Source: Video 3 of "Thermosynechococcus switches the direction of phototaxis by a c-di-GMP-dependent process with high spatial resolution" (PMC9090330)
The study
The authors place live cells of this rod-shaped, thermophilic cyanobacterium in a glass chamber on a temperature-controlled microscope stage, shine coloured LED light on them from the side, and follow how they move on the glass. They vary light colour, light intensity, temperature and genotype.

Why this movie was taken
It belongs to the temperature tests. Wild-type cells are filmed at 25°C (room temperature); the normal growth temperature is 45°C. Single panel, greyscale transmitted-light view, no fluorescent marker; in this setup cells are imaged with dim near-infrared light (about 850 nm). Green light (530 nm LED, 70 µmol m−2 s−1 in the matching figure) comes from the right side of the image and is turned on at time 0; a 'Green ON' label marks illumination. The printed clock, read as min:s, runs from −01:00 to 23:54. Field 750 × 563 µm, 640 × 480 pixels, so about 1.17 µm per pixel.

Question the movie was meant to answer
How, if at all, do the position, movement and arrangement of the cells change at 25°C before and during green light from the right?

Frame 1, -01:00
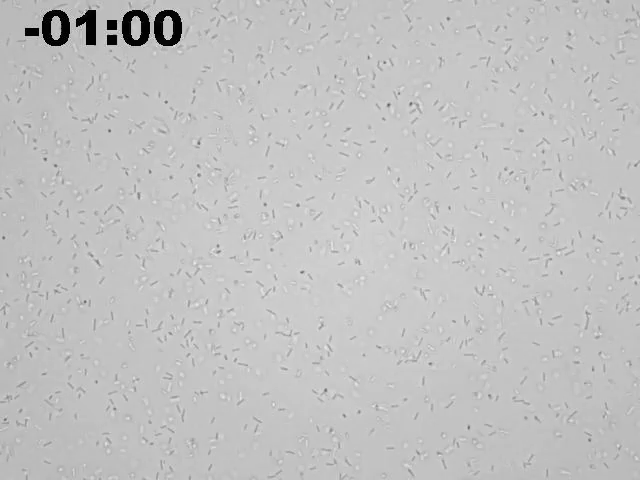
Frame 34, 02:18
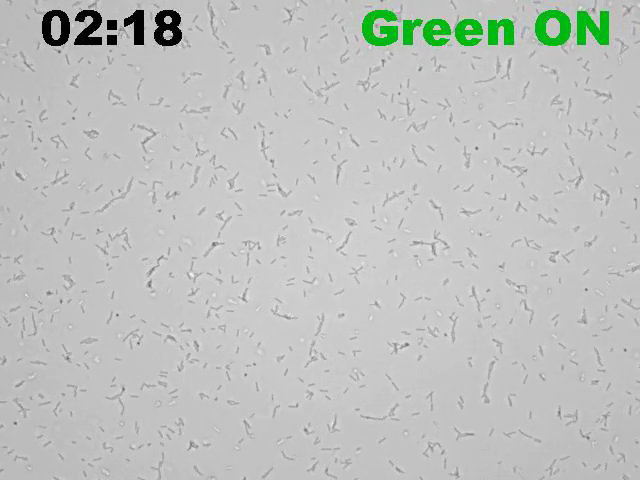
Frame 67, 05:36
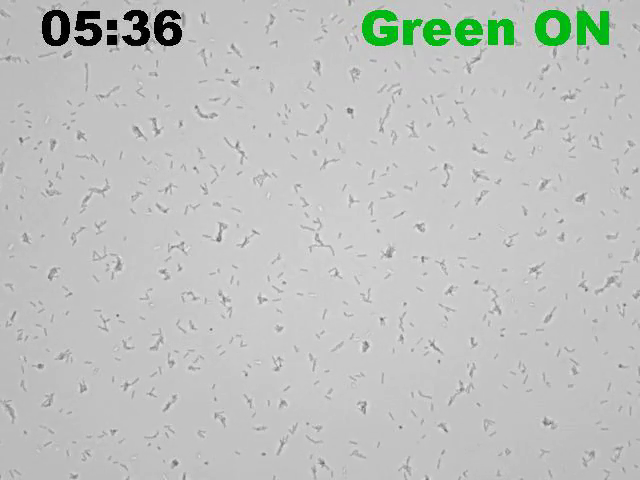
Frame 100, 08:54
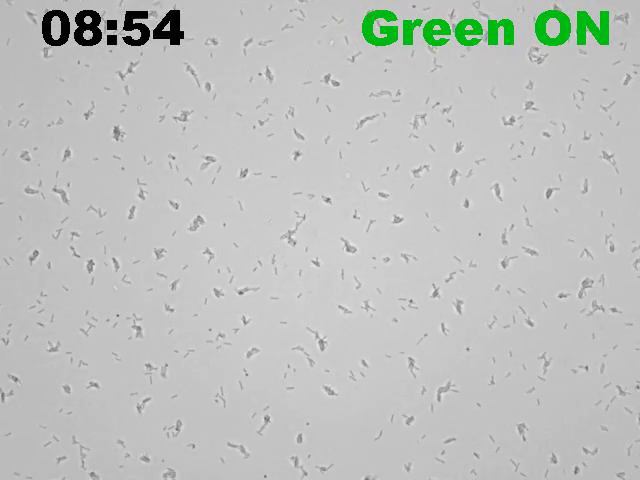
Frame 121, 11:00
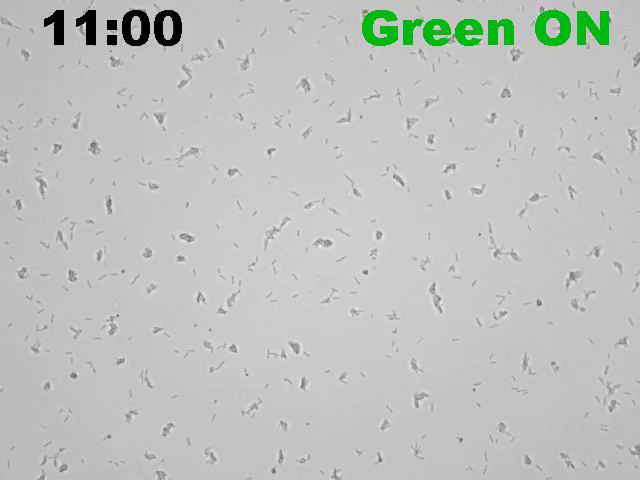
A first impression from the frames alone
Light triggers gathering first and steering one to two minutes later. Seen: neighbours begin linking about 30 to 40 s after green comes on and form chains by about 01:06 to 01:15, while net movement along the light path stays near zero. The bias away from the lamp appears only at two to three minutes and levels off by about four. Inference: light may first raise pilus activity without direction, and a slower process then sets which side pulls. The delay could be a second messenger building up, pilus machinery relocating, or competing positive and negative signals that cancel at first. A purely mechanical delay is also possible if strong neighbour pulling masks steering until groups form, but lone movers also lack a bias early.

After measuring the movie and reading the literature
Light first stirs cells, then steers them
In one movie of cool hot-spring bacteria, switching on a side light makes cells jerk about with little preferred direction within about 15 seconds, and only about two minutes after lamp-on do most moving groups travel away from the lamp.

Thermosynechococcus crawls with type IV pili. At 25°C, green light from the right makes it travel away from the lamp, opposite to its behaviour at 45°C. The question was whether gathering and steering start together.

Two limits come first. There is one 25°C movie, and no 25°C dark control or mutant. No pilus component was imaged in it.

In that movie the two do not start together. Before light, 58 of 1074 isolated displacements (5%) count as moves. After lamp-on this reaches 22% at 12 s and 36-40% at 21-48 s. Neighbours then link: object size starts to climb at 21-30 s and has risen by nearly half by 66 s, as chains form. Movement falls to 17-18% at 75-93 s, a pause the first reader did not report. Direction grows mainly after that. Among moving groups the share going left is 0.50 at 50-90 s (n=181), 0.73 at 130-180 s (n=360) and 0.85 after 260 s (n=1855); the mid-time is 140 s for groups and about 127 s for singles. Groups of one size class are unbiased until about 100 s and biased at 174 s, so size alone does not explain the delay.

The early bias is small rather than zero. Whole-image asymmetry already leans left from 30 s, at roughly a tenth of its later value, and the largest groups drift slightly. Gradual growth of a single steering process therefore remains possible. Very isolated cells are too few to judge.

At 45°C under green, a burst with no preferred side precedes steering clearly at 2 of 3 lamp-ons, and steering follows at about 22-32 s at 3 of 3. Green plus blue shows the steering lag at 2 of 2 but a clear burst at neither. Cells lacking PilB show no change, which argues against a camera or flow artefact at that temperature.

The paper reports part of this: directed movement is barely seen for 30 s at 45°C, marked in Figure 2F, with the same delay cited for Synechocystis. Its 25°C kymograph tilts late but the delay is not measured. In Synechocystis, speed and bias already respond differently to light. What remains is the early undirected burst and the 25°C timing.

I favour fast activation followed by slower steering (0.65). Its cause is untested: machinery relocation, a messenger, opposing signals, or photosynthetic energy for the burst. Sparse cells filmed every second, in light and dark at several temperatures, would settle it.

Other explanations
1. One process growing slowly, with early bias too weak to see well: about 0.2. For: small leftward asymmetry from 30 s. Against: at 25°C movement peaks and falls while bias is still small.
2. Mechanical masking by neighbours: about 0.12. For: linked cells at 66-84 s are the least mobile. Against: cells with no neighbour within 12 px barely lean at 15-90 s, and equal-sized groups change from unbiased to biased. The stricter 20 px test cannot decide: 12/18 and 6/15 left early, 33/51 and 106/164 late.
3. Opposing positive and negative signals that cancel at first: about 0.2, compatible with the main reading. No rightward phase was found at 25°C; V6 hints at one within noise.
4. The burst is a general energy effect of photosynthesis rather than a photoreceptor step: about 0.4 as the cause of step one; untested.
5. Settling or light-independent attachment explains gathering: about 0.1. For: cells are landing and no 25°C dark movie exists. Against: movement jumps at lamp-on; V5 groups shrink in the dark (64 to 46). But V6 groups barely shrink in the dark (about 97 to 91-97), so this support is 1 of 2 movies.
6. Drift, focus or tracking artefact: <0.05. Still cells do not drift, contrast changes smoothly, a tracking-free measure agrees on motion.
Items 3 and 4 overlap the main reading, so the figures do not sum to one.

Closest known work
PMC9090330 (source, opened): nearest. Same cells and movies; reports the 30 s delay of directed movement at 45°C. Left as new: the 25°C time course, and the early undirected burst measured apart from direction.
PMC5340875 (Chau 2017, opened by passages): in Synechocystis, bias and speed respond differently to light switches and bias returns over minutes, in two phases after blue. Differs: other species, coarser timing, no seconds-scale undirected burst in the passages read.
PMC4758948 (Schuergers 2016, opened by passages): most motile Synechocystis cells switch direction within about 1 min of directional light; without it PilB1 patches relocate at random within 5 min. No separate activation step in the passages read.
PMC8609350 (review, opened by passages): mentions motility and directional bias together; no onset timing.
Nakane and Nishizaka 2017: not opened, known only as cited in the source; my search did not return it. It may already describe part of this.

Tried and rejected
Tracking with a 6 px gate at 45°C lost most fast cells, so I used a tracking-free correlation asymmetry and a 10 px gate. Stage drift: none of this size. Early bias towards the lamp at 25°C: not seen. Differential temperature scaling of the two lags: dropped; burst dips at 2-12 s (45°C) against 16 s (25°C), and steering mid-times at 45°C vary because bias keeps growing in V1 and V5. The >20 px isolation test: too few cells. The printed clock of V1 does not match its lamp label; I timed it from the label at frame 16 with an assumed 4 s per frame, so its times are less secure.

